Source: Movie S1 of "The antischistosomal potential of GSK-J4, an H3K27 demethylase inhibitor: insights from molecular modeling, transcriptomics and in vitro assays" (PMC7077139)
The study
The authors ask whether histone demethylases of the parasitic flatworm Schistosoma mansoni could be drug targets. They use computer modelling to choose one enzyme (Smp_034000, related to human KDM6A/UTX), then test GSK-J4, an inhibitor of the mammalian enzymes, on cultured adult worms and schistosomula, the larval stage made here by mechanically transforming cercariae.

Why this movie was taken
It is a visual check to accompany an ATP-based viability assay. Schistosomula (BH strain) were kept in culture medium at 37 °C for 3 h, then treated, and were filmed by light microscopy after 48 h. Two panels are shown side by side: left, labelled DMSO, the vehicle control; right, labelled GSK-J4, 6.25 μM. The paper mentions no fluorescent marker or stain for this movie. Each panel has a scale bar marked "200 pixel"; its length in µm is not given for the movie. No clock is printed, and the frame interval and real duration are not stated.

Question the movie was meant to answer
How do the movement and appearance of schistosomula compare between vehicle and GSK-J4 after 48 h?

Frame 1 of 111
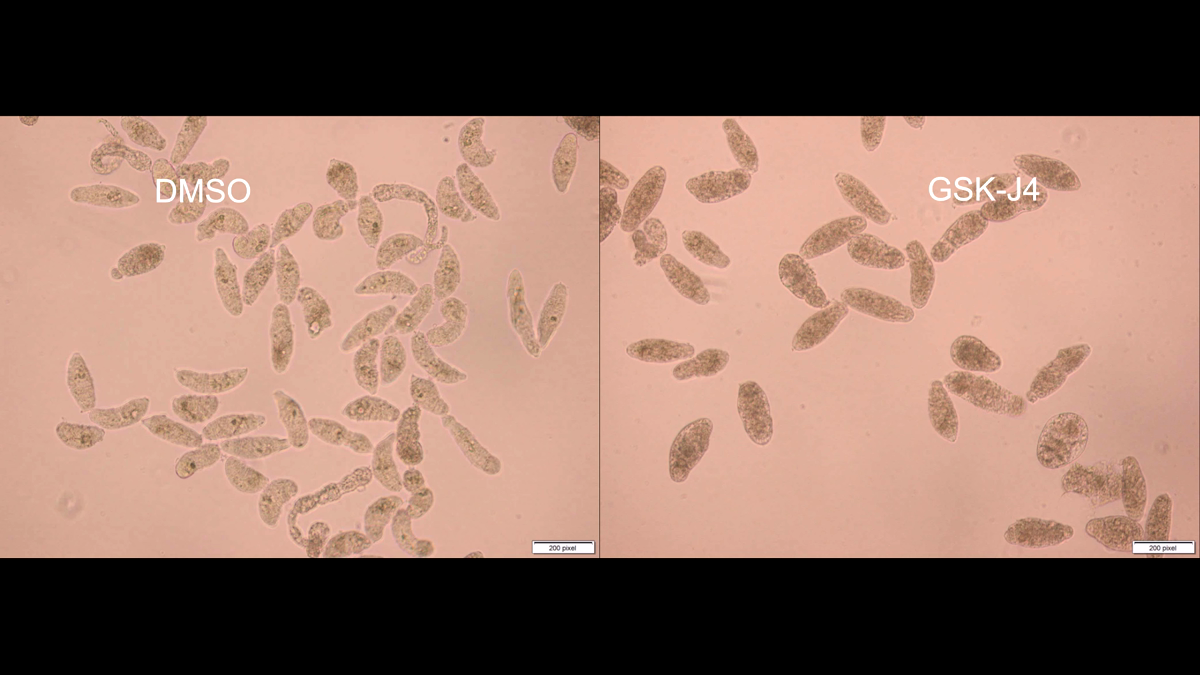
Schistosomula are young parasites made from swimming cercariae, here about two days old: each has shed its tail and is remodelling its surface for life in a mammalian host, a change that starts within hours (PMC3597483) and takes days to complete (PMC3166049). A syncytial tegument covers circular and longitudinal muscle, and nerves coordinate these layers so that the body lengthens, shortens and bends, the movement that in a host carries the larva through skin and vessels. GSK-J4 is an ester prodrug that, in mammalian cells, blocks KDM6 enzymes from removing methyl groups from histone H3 lysine 27. The test is whether 48 h of exposure leaves the larvae able to move and keep their bodies intact; the movie cannot show which enzyme was hit.

In vehicle, most larvae have kept a smooth tegument and fairly translucent tissue, and their curved, tapered or waisted postures suggest working muscle, though one frame cannot prove motion. A curved, beaded form ending in two prongs is probably a shed, forked tail; the other beaded forms may be tails or damaged larvae. One isolated vehicle larva is nearly as opaque and granular as the treated ones, so some injury occurs without drug. The GSK-J4 larvae are already more opaque and coarsely granular, mostly straight or stout, and a few near the bottom have ragged or swollen, vesicle-filled bodies. Without stain, this darkening means more light scattering, probably from disrupted, vacuolated tissue. Injury therefore seems to precede filming; the coming frames test movement.

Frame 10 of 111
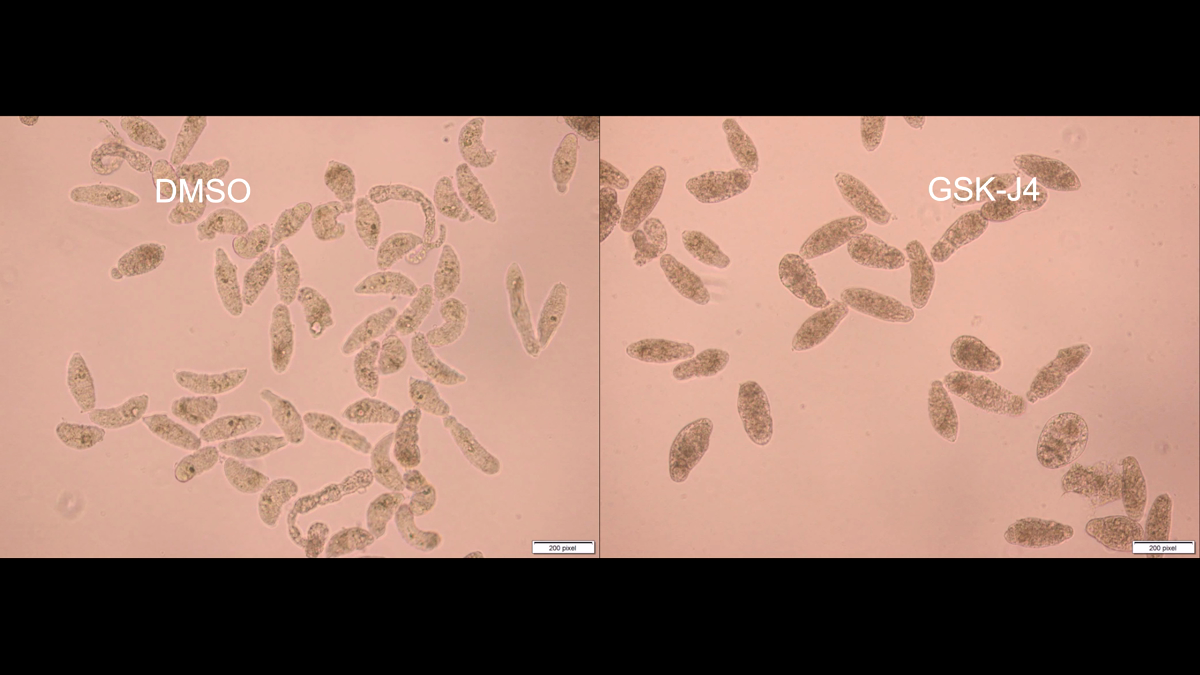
The vehicle larvae are alive and using their body-wall muscle, so the postures in the first frame did reflect working muscle. One of the isolated pair lengthens and narrows. In the lower group, one larva's waist shifts and changes shape along its body, and its neighbour swings one end sideways. Circular muscle probably squeezes the fluid-rich body longer while longitudinal muscle shortens or bends it, with nerves timing the alternation. The larvae stay roughly where they are, perhaps because they find little grip in liquid culture. The beaded forms and the dark, granular larva among them show no comparable shape change, consistent with debris or damaged animals.

No GSK-J4 larva visibly changes outline over the same interval, including those with fairly intact margins. Loss of movement therefore extends beyond the ragged bodies. Muscle failure, nerve block, energy depletion or death could each explain it, and this short stretch could still miss slow or rare contractions.

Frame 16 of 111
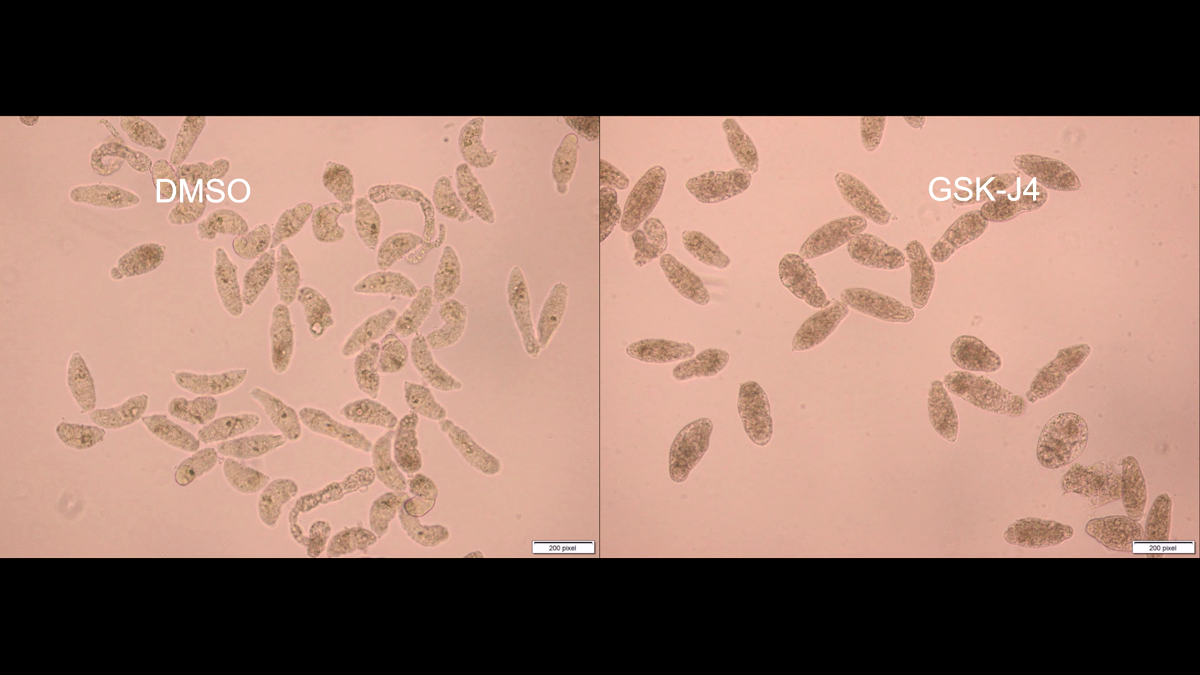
The vehicle larvae keep deforming locally, each on its own schedule, which suggests every body has its own working nerve and muscle circuit rather than being pushed by flow. The clearest case lies just below the dark granular larva: a compact, folded animal opens into an arc, then curls into a tight hook. Longitudinal muscle is probably shortening more on one side than the other, while the fluid-filled body resists collapse and so bends. The slender larva to its upper left smooths out the notch near one end and becomes more evenly tapered, as expected if a local band of circular muscle relaxes. In the long member of the isolated pair, dark internal material redistributes, probably displaced by body-wall contraction, though rotation or a focus change could contribute.

The GSK-J4 larvae again hold their outlines and positions, including the smoother-edged ones. This strengthens the case for lost motility, but still cannot separate paralysis from death.

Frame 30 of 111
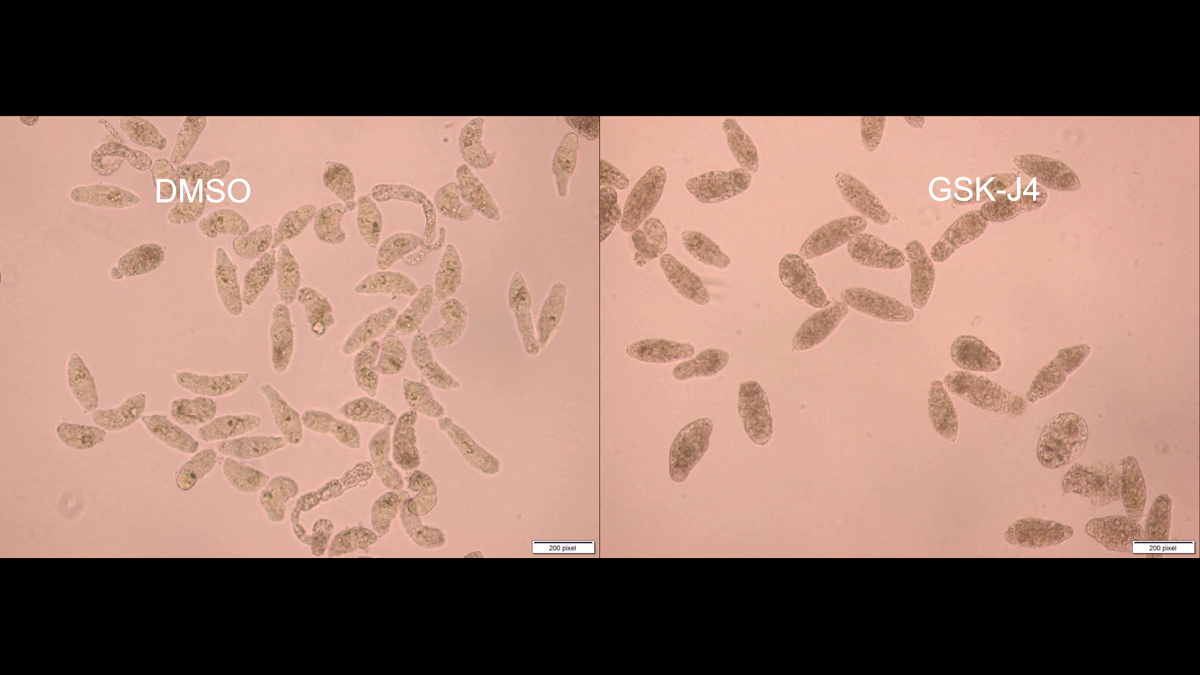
The vehicle larvae now show the shortening phase of the cycle, not only bending and lengthening. In the lower group, a long, slender larva keeps nearly its full length for most of the interval while a waist begins to form, then becomes about 15% shorter, with the waist near mid-body. Longitudinal muscle probably shortens it while a local band of circular muscle pinches the waist. Its necked neighbour straightens and keeps its narrow tip drawn out, probably as circular muscle squeezes tissue forward. Beside the beaded form, a bean-shaped larva pinches into two lobes. The last part of the shortening and the bean's pinch fall on the same frame, where many animals jump together. That points to a larger step in the recording, so these changes are real but their abruptness says nothing about contraction speed.

The dark, granular vehicle larva is nudged but keeps its shape while its neighbour narrows and bends, so touching an active animal is not enough to deform it.

The GSK-J4 larvae again show no contraction. The longer observation makes a chance pause in every animal less likely, but profound paralysis and death remain indistinguishable.

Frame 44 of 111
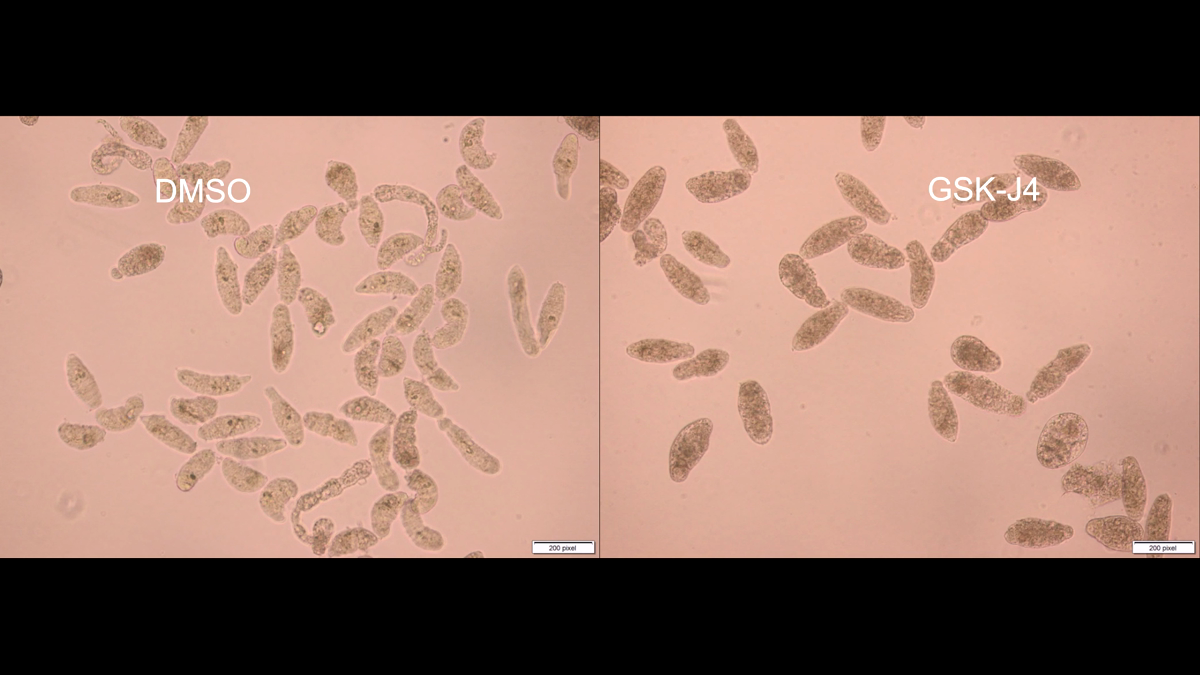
The vehicle larvae go on shortening and release earlier constrictions, so the body wall can relax in one place while it contracts in another. In the lower group, the slender larva with the mid-body waist shrinks steadily to about 58 pixels, roughly 30% below its longest, while the waist persists. It then loses the waist and becomes evenly tapered, with a wrinkled outline that fits a shortened body wall. Longitudinal muscle probably keeps pulling the body in, and a local band of circular muscle finally lets go. One member of the isolated pair changes late from a broad-ended wedge to a longer, more even tube, probably as circular muscle squeezes its wide end. Both late changes fall on one of the recording's larger steps, but the slender larva's shortening builds over many frames and does not depend on that step. Many other vehicle larvae stay nearly still, so pauses are normal and stillness in one animal is not proof of injury.

In GSK-J4, every visible larva still holds its shape. The ragged bodies do not visibly worsen either, so the damage appears established or progresses too slowly to see here.

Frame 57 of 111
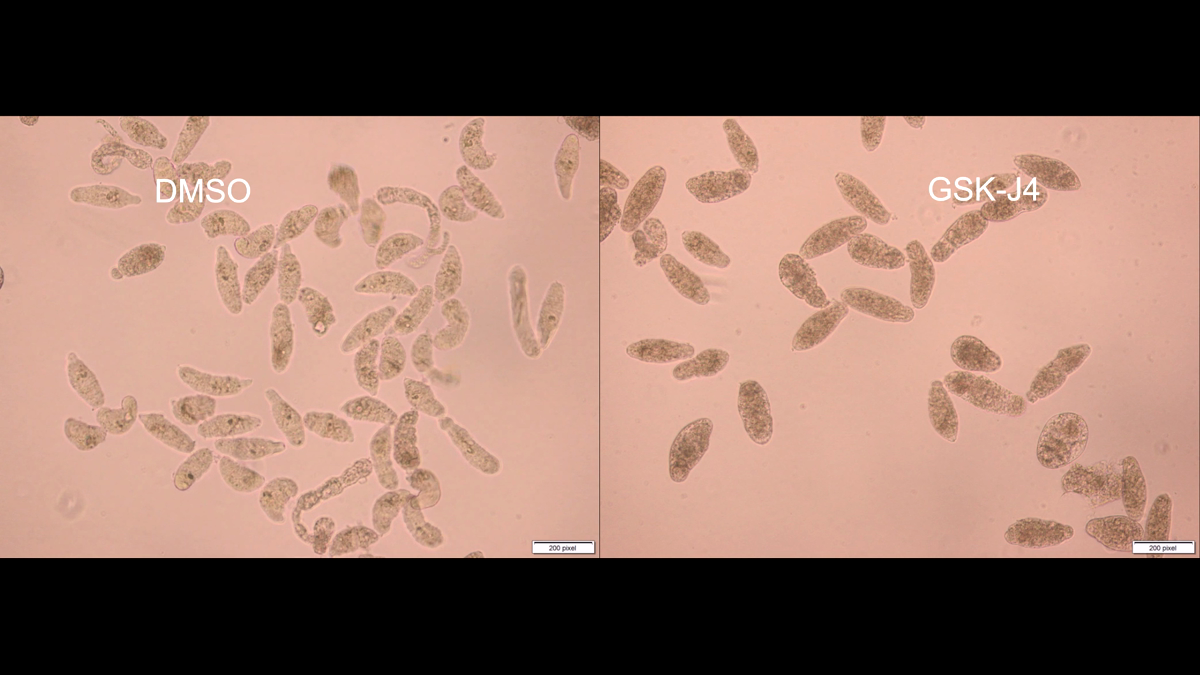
The vehicle larvae keep contracting, and some now seem to swing or roll rather than only bend in the plane of view. In the left-hand group, one larva hooks its end tightly beside its neighbour and stays curled, probably through one-sided longitudinal shortening. The animal below the dark, granular larva opens its folded body into a smoother arch. Over the last three frames, a larva near the top and the animal next to it, the longer isolated animal and one at the right edge of the main cluster blur while other adjacent bodies stay sharp. That local blur suggests fast movement or tilting out of focus, not a stage shift. Because these separated animals blur within the same few frames, some of the smear may come from how the video was stored, and speed cannot be read from it.

No GSK-J4 larva bends, shortens or blurs. One stout, isolated treated larva has slid by about 1% of its length and turned by about one degree since the start, but its outline and granules move together. A body carried without changing shape is probably drifting passively, so this is not evidence of working muscle. The rest stay in place, consistent with sustained loss of motility, whether by paralysis or death.

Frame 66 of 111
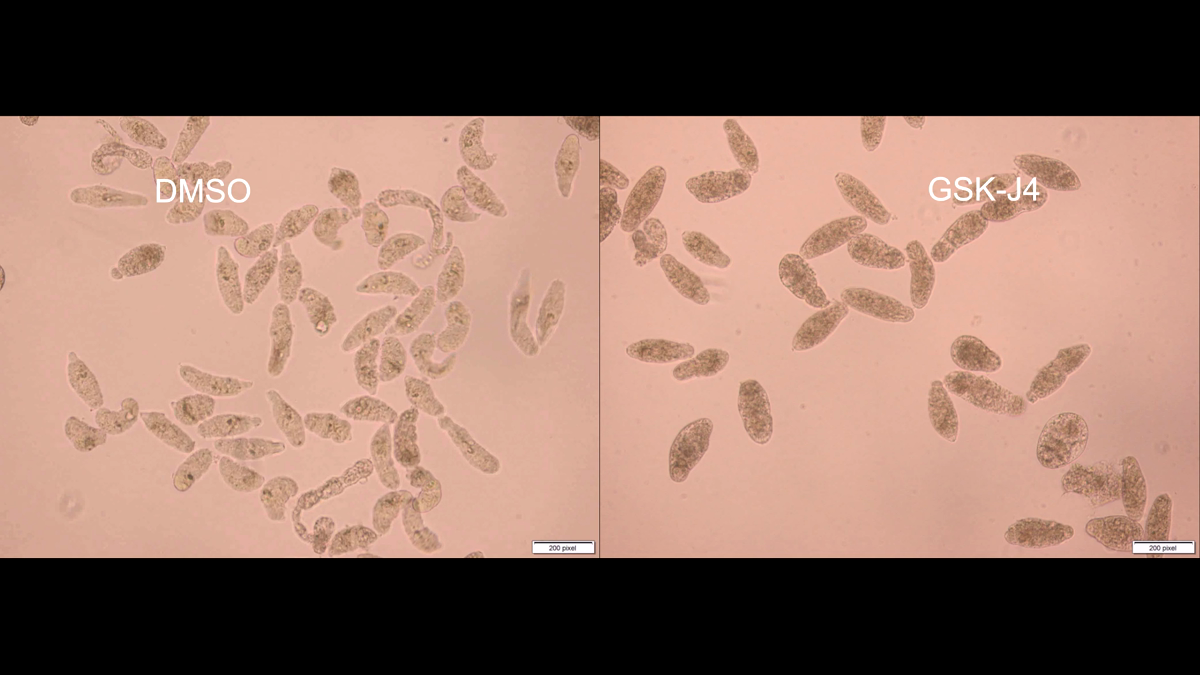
The vehicle larvae bring blurred body parts back into focus while their neighbours stay sharp, which supports my reading that those animals were moving or tilting. At the right edge of the main cluster, the larva with the smeared end resolves into a clear hook and holds it, probably because longitudinal muscle stays shortened along the inner side of the bend. The longer isolated animal shortens by nearly a fifth and widens. Its broad, blunt end first draws into a narrow neck, as a local band of circular muscle would do; the neck then lengthens, blurs and leans toward the partner while the body behind it bows. A larva near the top also sharpens, and its neighbour comes back into focus with its dark internal spot, perhaps gut contents, while its outline becomes uneven. The hook and the first neck appear on one of the recording's larger steps and so give no speed, but the isolated larva's later changes build over successive frames.

The GSK-J4 larvae, ragged or smooth-edged, keep the same shapes and show no further breakdown. The stout isolated one continues its slow slide and turn as an unchanged body, so the loss of motility looks sustained.

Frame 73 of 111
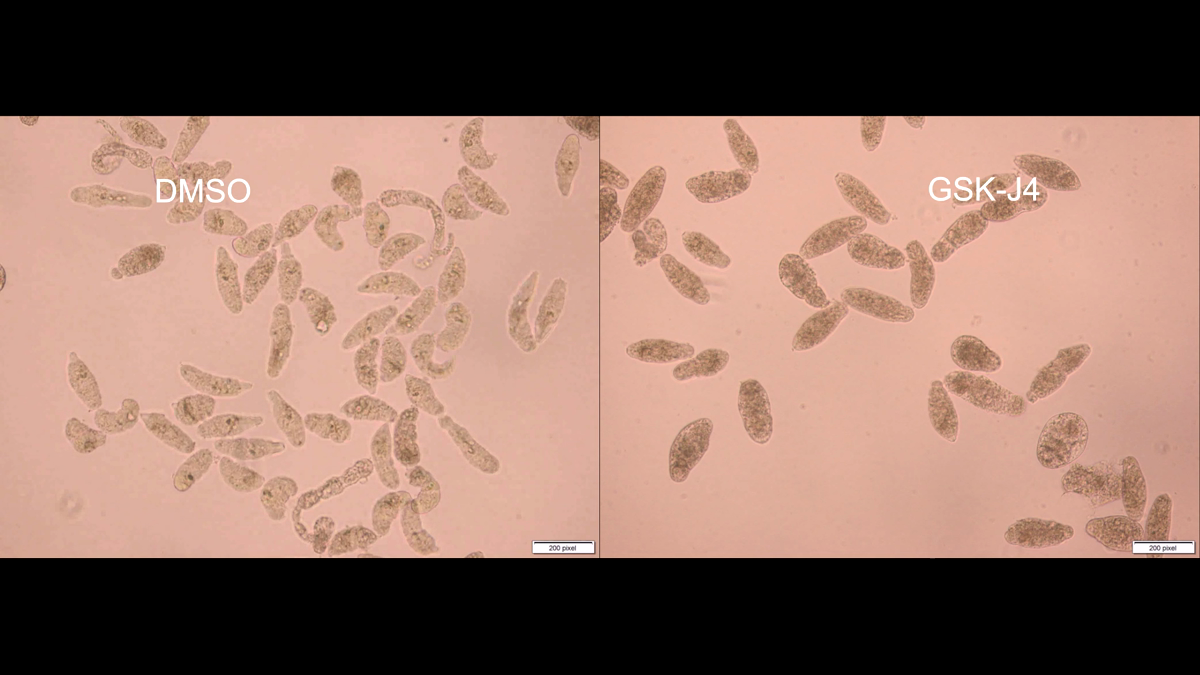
The longer isolated vehicle larva now reverses the constriction described in the last note: its necked end spreads into a smooth, pointed taper and its middle widens, while its partner changes far less. A local band of circular muscle probably relaxes, so fluid-filled tissue moves back into the narrowed region. The tip also sharpens, so some of the apparent change could come from that end tilting back into focus. The reshaping takes several successive frames and is still under way at the end. This stretch is therefore not explained by one step in the recording, although real speed remains unknown.

Other vehicle larvae also stay active. The animal beside the DMSO label stretches into a longer, narrower body, as circular squeezing would do, and one near the top draws a blurred end into a clear, rounded tip. The hooked animal at the right edge of the main cluster keeps its curl, so longitudinal muscle there may be holding tone rather than cycling.

The GSK-J4 larvae show neither contraction nor relaxation, and their tissue does not visibly break down further. The stout isolated larva has now moved by nearly 3% of its length and turned by about two degrees, with its shape and granule pattern intact, so it is probably being carried or settling rather than crawling.

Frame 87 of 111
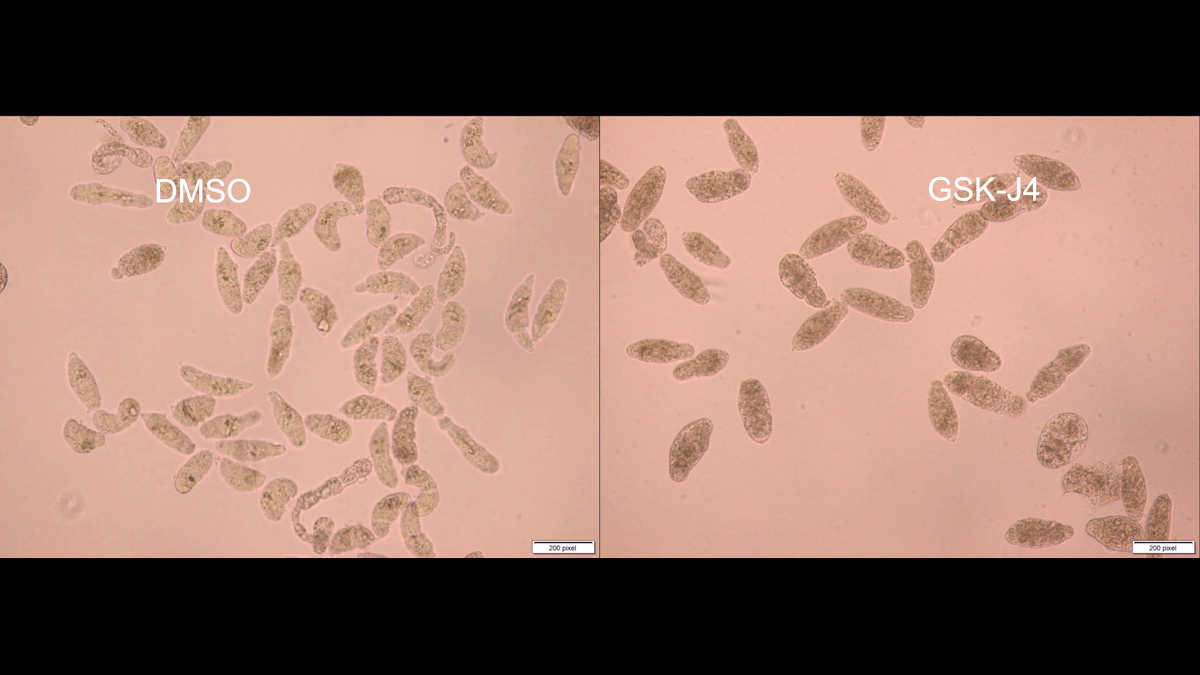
The vehicle larvae form new constrictions, while the longer isolated animal shortens strongly. It falls from about 82 to 70 pixels and widens as it shortens, then a waist pinches off a lobe at the end nearest its partner. Longitudinal muscle probably draws the fluid-filled body in, and a band of circular muscle makes the waist. The horizontal larva in the main cluster changes its pointed tip into a small knob on a narrow neck. In the lower-left group, a tapered larva gains a deep constriction behind one end. In both, circular muscle is probably tightening locally. In a host, such local squeezing and release would help a larva probe and push through tissue, but here the animals stay in place. The larva beside the DMSO label stays drawn out, and the hooked larva still holds its curl.

No GSK-J4 larva forms a neck, bends or recovers shape, and the ragged bodies look unchanged. Besides the stout larva that keeps slowly turning, one treated animal at the lower edge slides by about 1% of its length. All parts of it move together, so something outside the animal, such as slight fluid movement, probably displaced it. Motility remains absent, without showing whether these animals are dead.

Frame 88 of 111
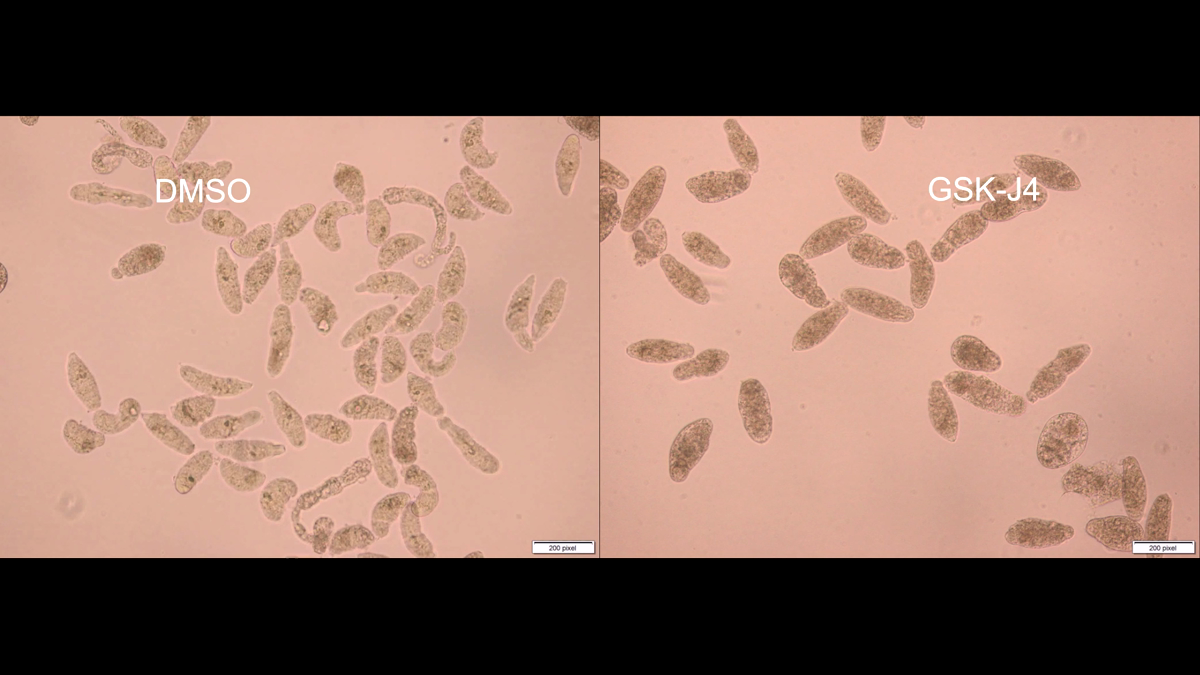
Neither group visibly changes shape over this single-frame step. The vehicle larvae hold the postures they had just formed: the horizontal animal in the main cluster keeps its small knob and narrow neck, its hooked neighbour stays curled, and the longer isolated larva keeps a pinched-off lobe at one end and a taper at the other. Those constrictions are therefore not one-frame flickers. Local bands of circular muscle are probably staying tight, with longitudinal muscle holding the hook, although an unchanged outline cannot distinguish held tension from a pause between contractions.

The GSK-J4 larvae also keep their outlines, and their granular or ragged bodies break down no further. Over so short a step, stillness does not separate the groups, because healthy larvae are still here too. The evidence for lost motility remains the longer record, in which vehicle animals repeatedly reshape and treated ones do not.

